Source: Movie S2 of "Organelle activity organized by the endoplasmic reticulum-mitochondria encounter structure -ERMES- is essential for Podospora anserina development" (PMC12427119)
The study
ERMES is a protein complex that tethers the endoplasmic reticulum to mitochondria. The authors compare wild-type hyphae with a temperature-sensitive mutant of one ERMES component, MDM10 (mdm10-1), and examine several organelles by live confocal imaging.

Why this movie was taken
It is one of a wild-type/mutant pair used to study peroxisomes at 37°C, the mutant's restrictive temperature. This one is most likely the wild type; no genotype is printed. Green is FOX2-GFP, a peroxisomal fatty acid β-oxidation protein tagged at its own locus. Top: GFP alone; bottom: the same field with GFP over bright field. A leading hypha lies horizontally, with its rounded end, presumably the growing tip, at right. The clock runs from 0000 to 02:00, apparently minutes:seconds, over 343 frames (about 0.35 s apart). Scale bar 5 µm.

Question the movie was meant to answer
What do peroxisomes look like in this hypha, and how, if at all, do their shape and position change over time?

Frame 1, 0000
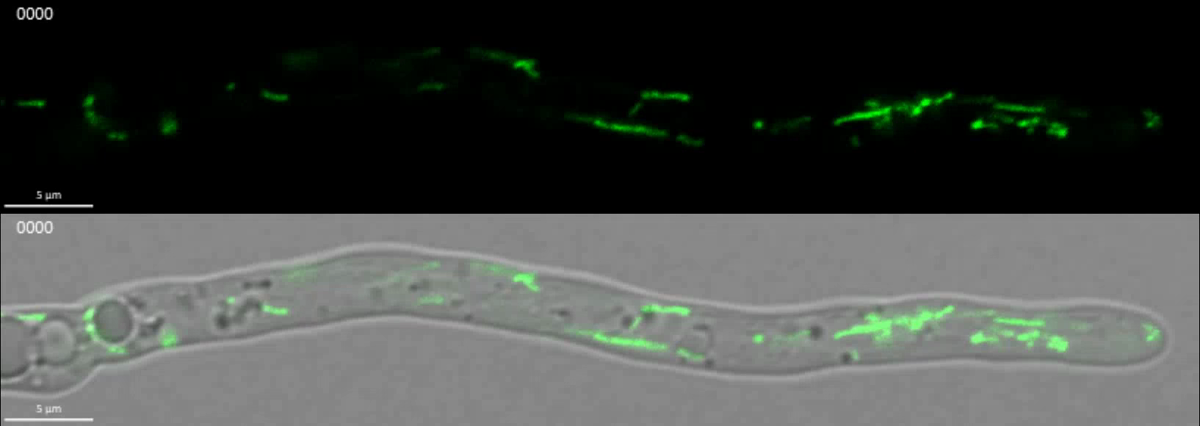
This hypha, presumably wild type, is a tip-growing cell whose peroxisomes carry FOX2, a β-oxidation enzyme, so FOX2-GFP marks organelles that break down fatty acids. In other filamentous fungi, peroxisomes move along microtubules driven by kinesin and dynein, often by hitchhiking on early endosomes (PMC5176036). In P. anserina their final scission needs the dynamin DNM1 and its receptor FIS1, although beaded constrictions can form and vanish without either (PMC7175800). The movie asks what shape they hold, and how they move, over two minutes at 37°C. This matters because ERMES loss could disturb them through altered ER–mitochondria contacts and lipid supply, or through ERMES–peroxisome links like those described in yeast.

At the start, many peroxisomes appear tubular rather than round, some several micrometres long, alongside short rods and dots. Most lie along the growth axis, consistent with alignment on cytoskeletal tracks, though none are labelled here. They are unevenly distributed, densest about 6–20 µm behind the apex, with a small group almost at the tip dome and sparser ones further back. Near the base, some curve around a large round body, probably a vacuole. Some long profiles look beaded and could be rows of touching peroxisomes or tubules preparing to divide; one frame cannot separate these, nor show which are moving.

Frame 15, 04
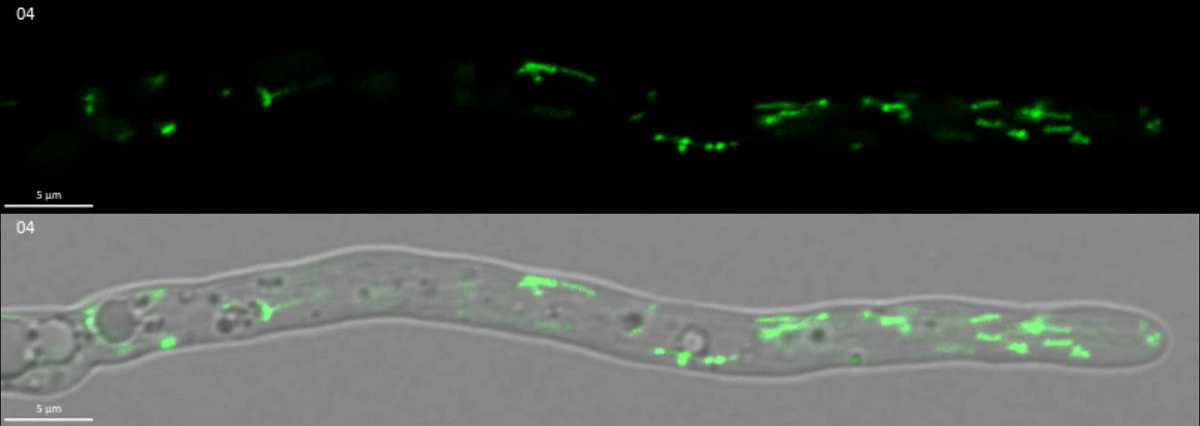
Peroxisomes in this hypha are being actively transported and reshaped within seconds. One rod in the mid-hypha runs about 6 µm tipward in some 3–4 s, keeping its alignment, and appears to join a beaded line at the rear of the subapical cluster. That speed, roughly 1.5–2 µm/s, and its straight path fit motor-driven transport, probably along microtubules, rather than diffusion; whether it rides an endosome cannot be seen.

Not every peroxisome is moving. A dot near the cortex beside the cluster hardly shifts, and the tip group persists, suggesting some are anchored or simply not engaged by motors.

The subapical cluster loosens into shorter rods, and the long mid-hypha tubule gives way first to two rods, within a single frame, and then to a row of dots. This could reflect fission, but separation of overlapping peroxisomes or tilting out of the focal plane would look similar. Toward the base, a faint profile comes in from the tipward side and by about 03 meets a nearly stationary peroxisome, which then carries a thin tipward tail. Contact between two organelles is therefore likelier than a tubule pulled out of the first.

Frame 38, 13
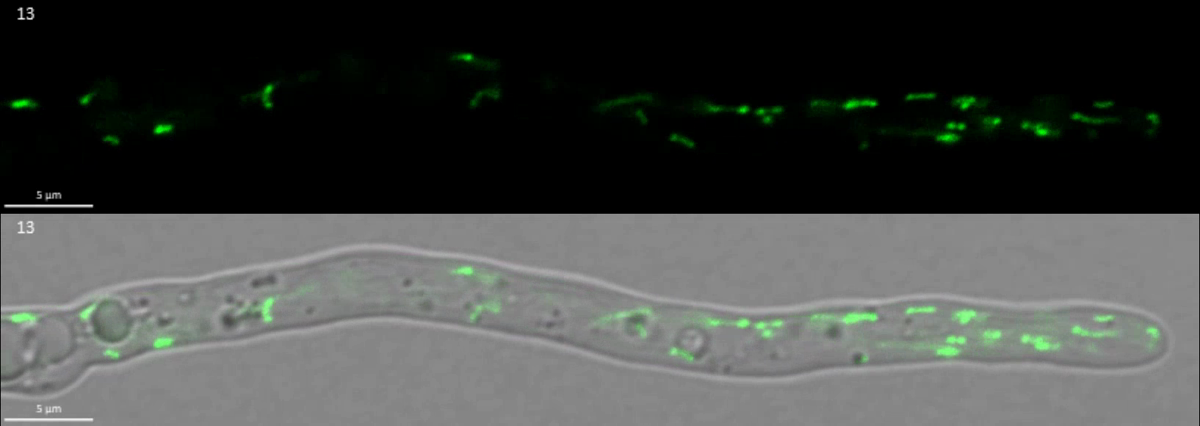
Peroxisome traffic in this hypha runs both ways, adding baseward runs to the tipward one seen earlier. Near the base, a thin tubule about 5 µm long appears ahead of the large vacuole, slides past it at roughly 2 µm/s and, if it is the same organelle, continues toward the rear as a shorter rod. In other fungi dynein drives such retrograde runs, so opposing motors probably work here too. The mid-hypha peroxisomes instead shuttle back and forth, ending a few micrometres nearer the base.

The beaded row beside the mid-hypha round body leaves as a unit: within about 1 s it thins out and slides some 5 µm tipward, then rests as a faint, smooth profile nearly 5 µm long. Travelling together at such speed favours one stretched tubule, or peroxisomes linked on one carrier, over independent neighbours, although a bead or two may have stayed behind. Subapical rods keep re-sorting, yet the cluster remains, so it probably reflects exchange rather than fixed storage.

The tip group, the cortical dot and a basal dot barely move, strengthening the case for anchoring. The branched basal peroxisome keeps its tipward tail until about 11 s; it then looks compact while its body stays put.

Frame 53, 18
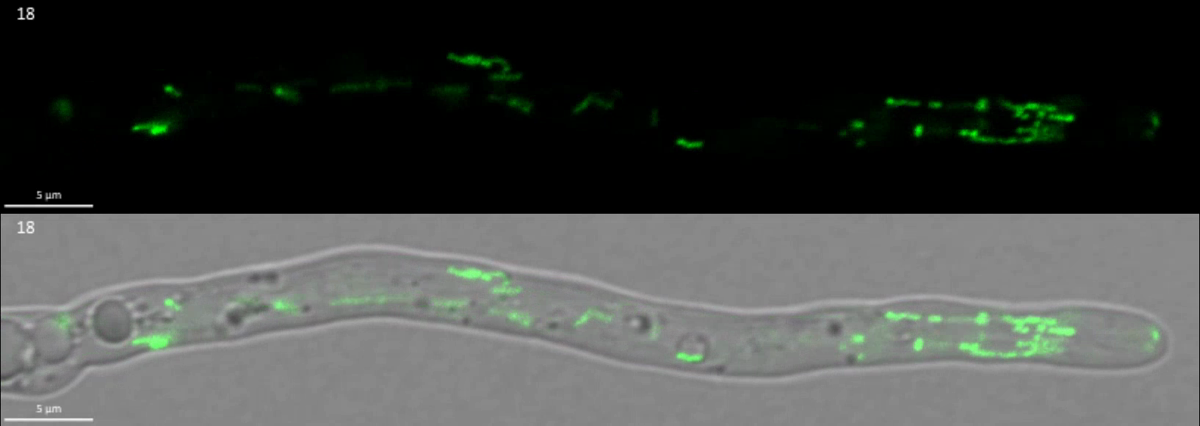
Peroxisome traffic now splits this hypha into two zones: mid-hypha peroxisomes run mainly baseward while the subapical ones gather more tightly. Within about 2 s the peroxisomes tipward of the mid-hypha round body leave, opening a nearly empty stretch of 7–8 µm, while rods accumulate further back. By 18 s a faint tubule about 4 µm long extends along the axis there; if it is one organelle, it has travelled baseward at roughly 3 µm/s, again pointing to motors, probably dynein.

The rods just behind the tip group also disappear, leaving the cluster densest about 5–11 µm behind the apex. Balanced opposing motors or changing track polarity could hold it there. Within it, a smooth tubule about 4 µm long appears at 16 s, then looks shorter and beaded; fission, overlap and tilt all remain possible.

The tip group and the peroxisome against the mid-hypha round body stay put. The branched basal peroxisome opens and unfolds around 16 s as faint profiles slide past it, but a short rod remains within about 1 µm of the same place, so its anchoring appears to outlast the change of shape.

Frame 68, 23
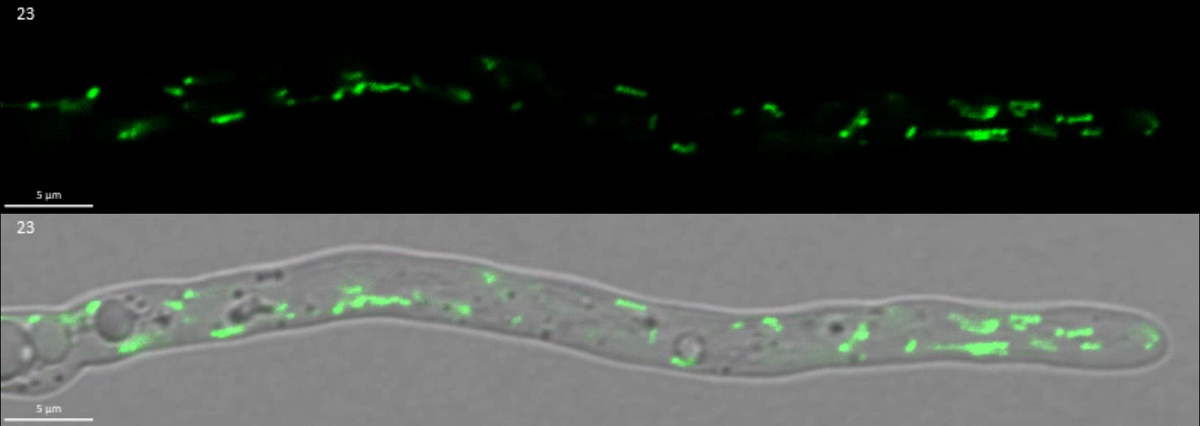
The two-zone pattern breaks down as the subapical cluster releases peroxisomes in both directions, so the zones noted at 18 s were a momentary imbalance. A rod at the cluster's rear runs about 9 µm baseward in just over 2 s, holds still for nearly 2 s in the stretch that had emptied, then turns back and moves 1–2 µm tipward by 23 s. A run at roughly 4 µm/s, a stop and a reversal suit opposing motors engaging and releasing on the same organelle or its carrier. Other rods edge slightly tipward, and the cluster opens into separate rods.

An elongated subapical profile holds about 5 µm until 22 s, then shows a bright body with a faint baseward tail; stretching by motors or overlapping organelles could explain this. Near the base, a bright peroxisome persists until 22 s, when a rod emerges on its tipward side and runs several micrometres away, leaving a dimmer body slightly baseward; fission or separation of neighbours is possible.

The tip group and the peroxisome on the mid-hypha round body still hold their positions.

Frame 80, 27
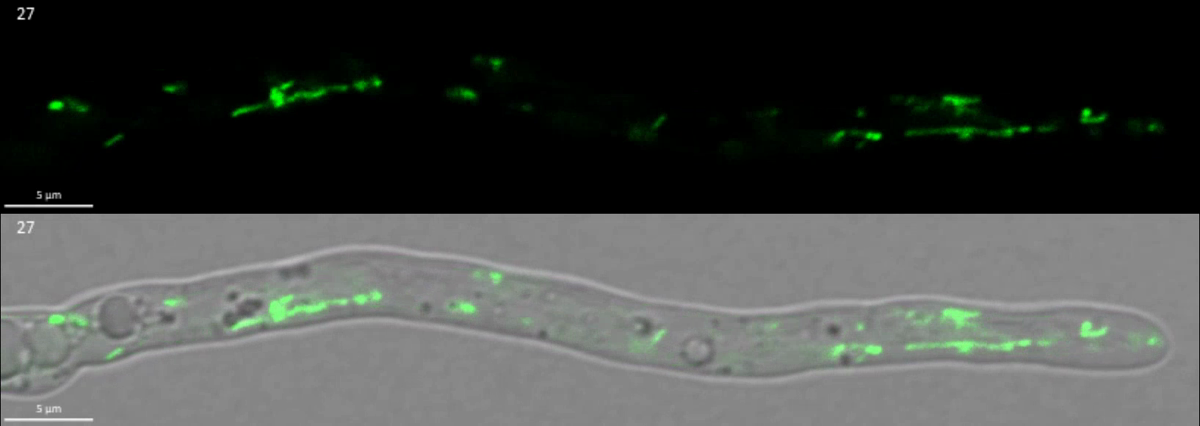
Peroxisomes in this hypha are being sorted onto shared lines, probably microtubules, as motors carry them in both directions. In the subapical cluster, separate rods and dots line up over about 4 s into a thin beaded line 8–9 µm long. Because it assembles from visible pieces, it is more likely several peroxisomes aligned end to end than one tubule, though its thin baseward stretch could be a pulled extension. Another rod leaves the cluster's rear, runs about 4 µm baseward at roughly 2 µm/s and stops beside peroxisomes already there.

Near the base, a tubule of about 5 µm appears at 26 s. Within a second its larger part has moved tipward to join a second line, while a short rod remains behind and shifts baseward. Fission is possible, but so is separation of two touching peroxisomes.

The peroxisome on the mid-hypha round body is no longer visible by 27 s, so it was not permanently anchored unless it merely left the focal plane. The mid-hypha is now sparse, while the tip group persists.

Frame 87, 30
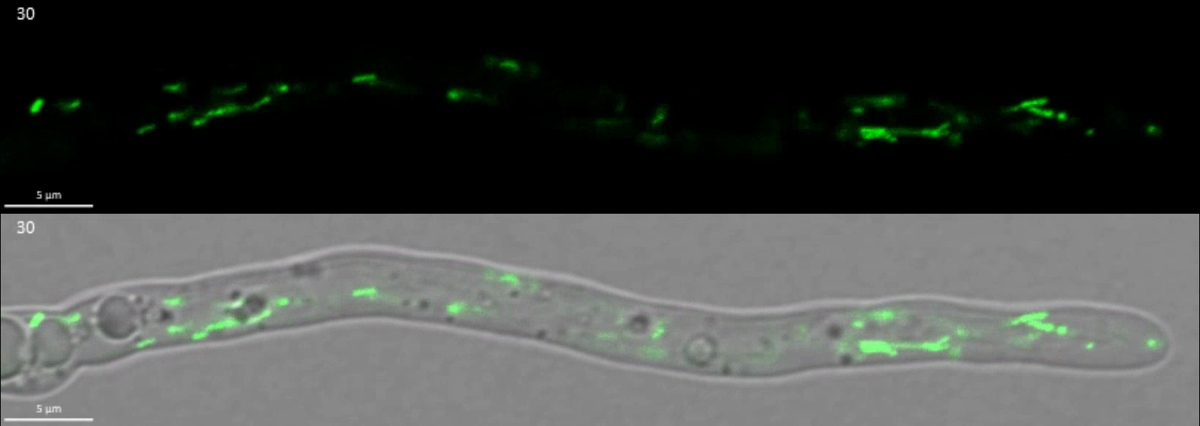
Opposing runs now reach the tip region, and peroxisomes there swap places. A compact body at the cortex of the subapical cluster stretches, then within about 0.4 s a rod separates from its tipward end and runs some 3 µm toward the apex. Fission under motor pull is possible, but so is one of two stacked peroxisomes leaving. The hooked peroxisome behind the apex holds until 29 s, then straightens, runs baseward and meets that rod about 7 µm from the tip, leaving a dot behind. The tip group is therefore only partly stable: one member has left, while the most apical dot stays.

The long beaded line first slides about 3 µm baseward in roughly 1 s at nearly constant length, so its parts move together. Its rear then stops at the dots behind the cluster while its front keeps retreating another 3–4 µm, leaving two thicker bodies joined by a thin stretch. One tubule, linked peroxisomes, or separate ones carried on the same track and then bunching up would all fit. The basal line breaks up, most of it shifting baseward while one rod stays.

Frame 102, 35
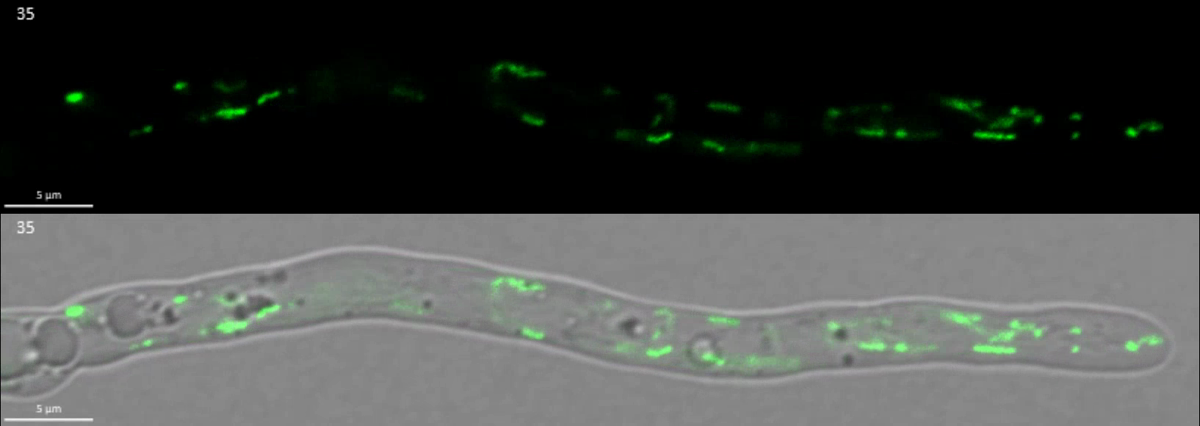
Peroxisomes refill the mid-hypha as the subapical cluster spreads, and one separation now looks more like division than earlier cases. Two thick bodies in the cluster are joined at 33 s by a thin stretch of about 3 µm. Within about 0.7 s this link disappears while the tipward rod advances some 1.5 µm, pauses, then advances again. This suits fission of a tubule under motor pull, although touching neighbours parting still fits.

The two rods that met behind the apex compact into one body, look briefly ring-like, then scatter as dots and short rods by 35 s. Their meeting was probably contact or overlap, not lasting fusion.

A faint tubule or aligned row drifts about 2 µm baseward beside the mid-hypha round body, and the bend nearer the base empties. At the base, one of two peroxisomes shifts about 2 µm tipward to join its neighbour by the vacuole. The tip group gains members by an unseen route, so it too probably exchanges peroxisomes.

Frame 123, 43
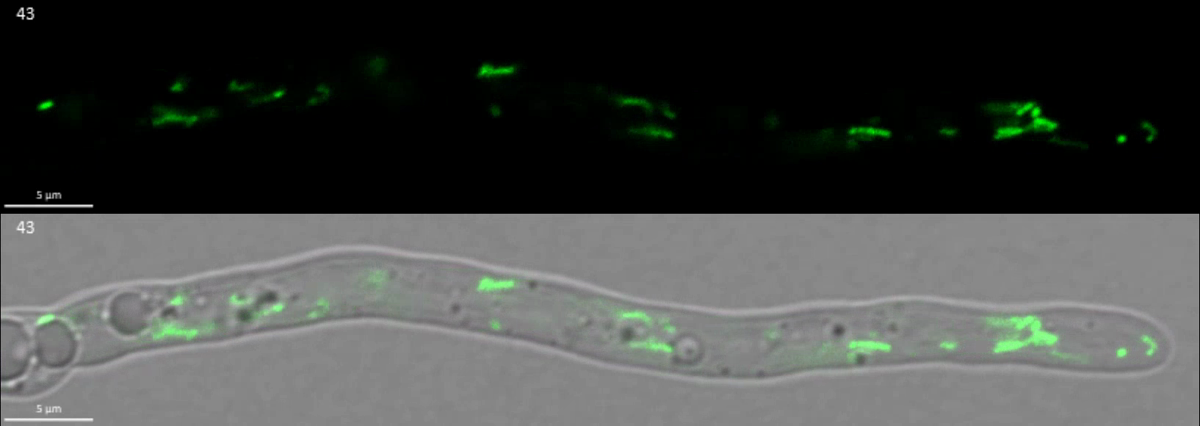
Subapical peroxisomes regather near the apex, and flexible tubules bend and stretch on the way. Two segments of the lower row meet as a line of about 6 µm by 39 s, but within a second they part again: a rod leaves the line's rear and runs about 3 µm baseward, while the longer front part edges some 2 µm tipward. Meeting and separating this quickly favours contact on a shared track over fusion. The front part looks kinked at 41 s and has packed into the cluster by 43 s, which favours overlapping peroxisomes moved by motors over one lasting tubule.

One peroxisome at the mid-hypha cortex stays put while it turns from hook to arch, looks ring-like at 39 s, reopens and ends as a straight rod. It is probably held locally while forces bend its membrane; curling is likelier than a true ring.

By the basal vacuole, a tubule or row reaches some 2 µm further baseward with a bright leading end, then breaks up. The bright basal dot shifts about 2 µm baseward after 41 s, so any anchoring was reversible. The stretch tipward of the mid-hypha round body empties, while the tip group persists.

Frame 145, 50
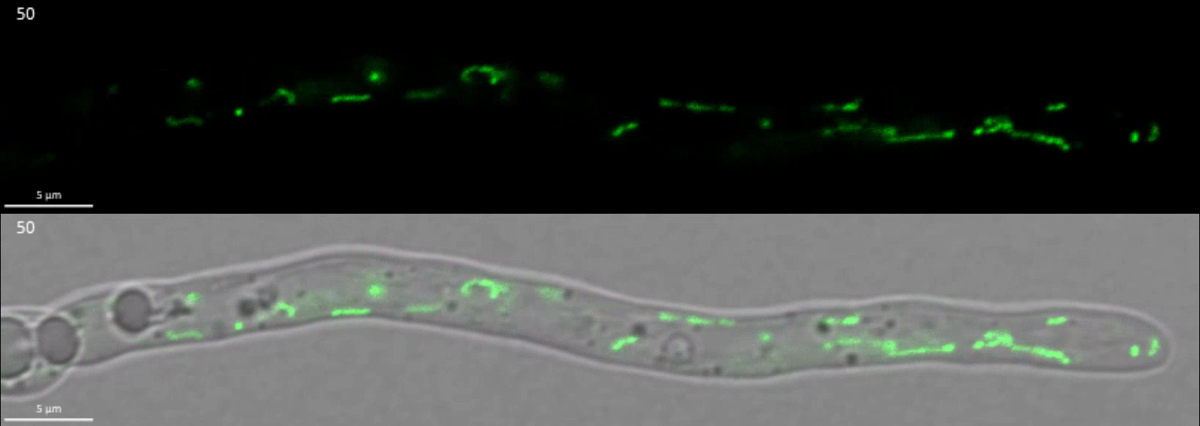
The subapical cluster first takes in peroxisomes and then releases them, again showing exchange rather than storage. Within about 1.5 s of 43 s, a rod behind the cluster runs roughly 6 µm tipward, at about 4 µm/s, and appears to merge into it. The cluster then sorts into parallel rods, probably on separate tracks. Around 47 s another tubule follows tipward from further back, by several micrometres.

By 49 s a thin profile of 4–5 µm extends baseward in line with the lower rod. A second later it has slid 2–3 µm baseward, opening a gap while the rod stays. It moves almost as a unit and looks fairly continuous, so a true tubule is likelier here than in the earlier beaded lines; fission or parting neighbours could both explain the gap.

The mid-hypha cortical peroxisome curls into an arch again without leaving, supporting local tethering of a flexible membrane. The bright basal dot moves baseward and is lost by 48 s. A clump near the basal vacuoles disperses as rods repopulate the bend. The tip group persists, though its hook becomes a short rod.

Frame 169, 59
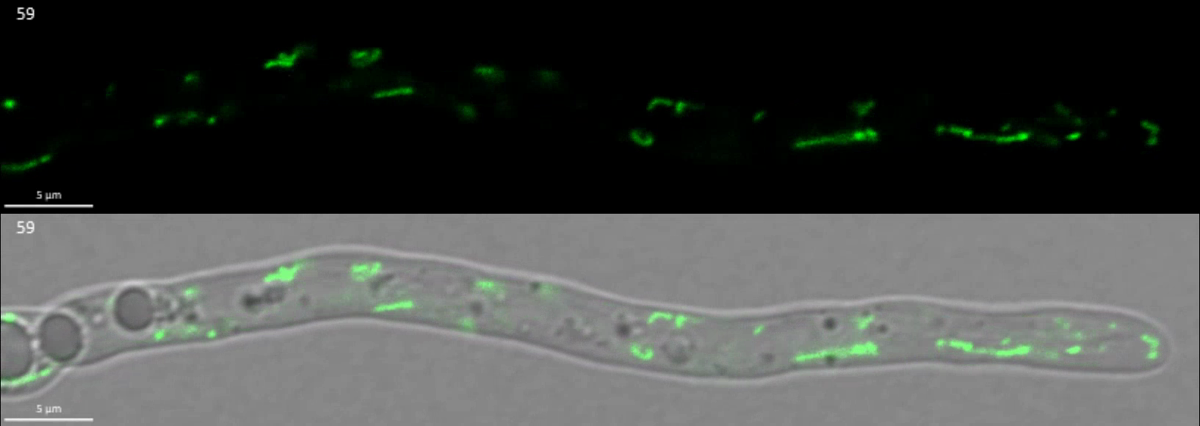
The subapical cluster is splitting into two groups while the peroxisomes at the apex settle into place. Between 52 and 55 s its rods slide into a shared line about 8 µm long. By 59 s one thick row lies 18–23 µm behind the apex and a beaded line 8–14 µm behind it. The front line appears to form when a rod runs about 3 µm baseward to join another in under 2 s, which suits motors on a shared track.

The arched cortical peroxisome closes to a ring-like shape, sends out a tipward tail of about 4 µm at 53 s, then shortens. Around 56 s a rod pulls free of it and runs about 6 µm baseward in some 2 s, while a dimmer body remains at the original site. Fission of the held organelle under motor pull, or departure of a second peroxisome lying against it, would both fit; either way the tethered site itself stays occupied. A rod beside the mid-hypha round body likewise bends into an arch, ring-like form and hook, showing that more than one peroxisome is this flexible.

From 53 s the tip group forms a curved row along the dome, perhaps held by the apical cortex. At the base, a tubule slips baseward past the vacuoles.

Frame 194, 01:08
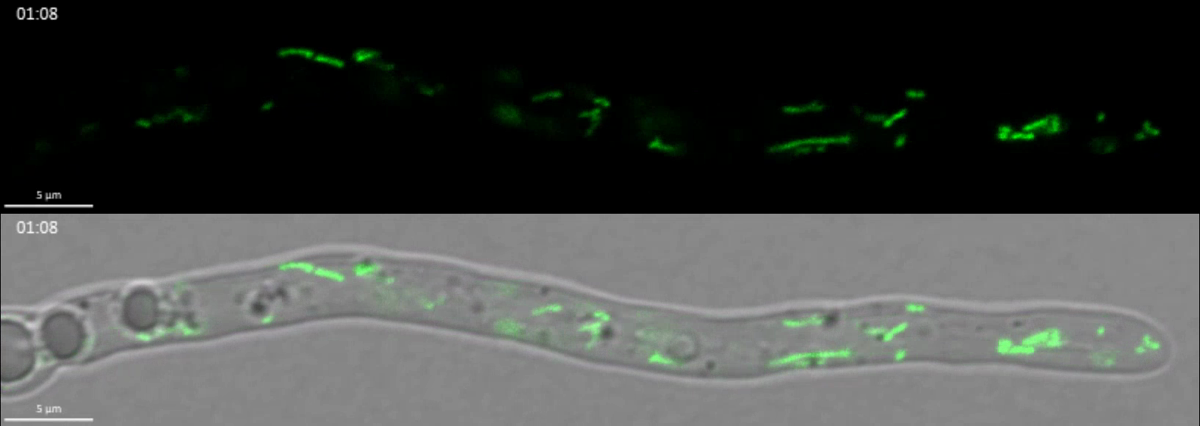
The subapical peroxisomes move as a group, first baseward and then toward the apex. Within about 1 s of 59 s the front line contracts into a clump 12–15 µm behind the tip. After 01:02 the clump lengthens, sheds dots and advances about 4–5 µm, packing 6–10 µm behind the apex by 01:08. A cortical rod close by hardly moves, arguing against bulk cytoplasmic flow. At about 1 µm/s or less, slower than single runs, the advance probably sums many brief motor runs, with opposing motors competing.

Behind it, the thick row slides about 5 µm baseward in some 2.5 s at nearly constant length, leaving a rod behind, so a tubule is likely within it; by 01:04 most of this material has turned tipward again. Toward the base, two rods form one line of about 5.5 µm at 01:06 and are apart again by 01:08, favouring contact over fusion.

The ring-like mid-hypha peroxisome gives way to a straight rod, suggesting it was curled. The apical row becomes separate dots but stays at the dome; another dot 3–4 µm behind the tip holds still.

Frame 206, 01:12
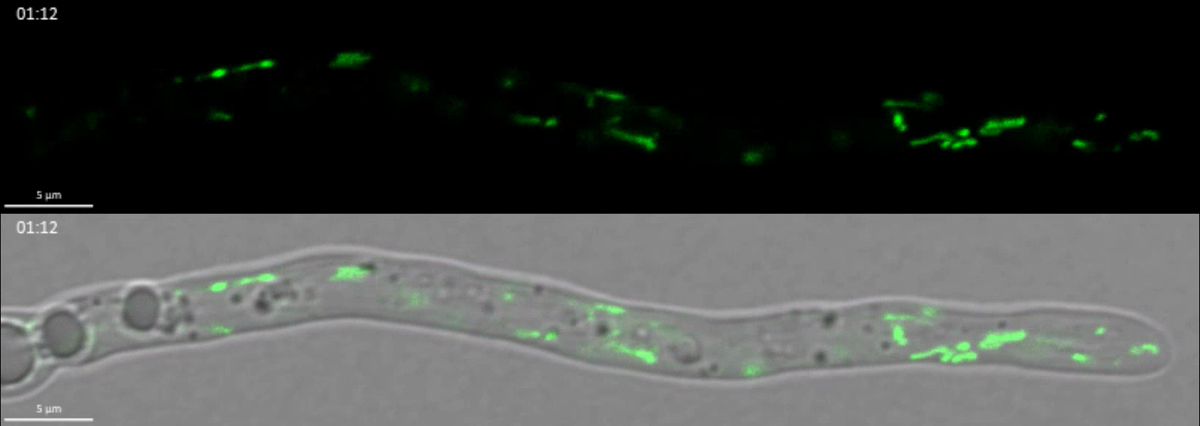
The subapical cluster breaks up and re-forms further back, as peroxisomes from both sides converge on it. By 01:09 its front rods reach about 3–5 µm behind the apex while its rear body falls behind; by 01:11 the front rods have also turned baseward. Meanwhile the lower row behind them separates: rods run tipward toward the cluster, while a longer piece slides baseward, then compacts and blurs, perhaps partly leaving focus. By 01:12 peroxisomes pack 8–15 µm behind the tip, with an emptier stretch behind. Such reversals suit opposing motors better than one-way flow.

Toward the base, the two rods overlap and by 01:09 form a narrow loop, which opens into a hook and then a baseward line about 3.5 µm long. By 01:12 it has bright ends joined by a thin stretch. A folded tubule pulled straight would explain this, as would rods sliding past each other, so the earlier preference for mere contact is less secure. The thin link could precede fission, but no division is visible.

The apical group and the dot 3–4 µm behind the tip persist.

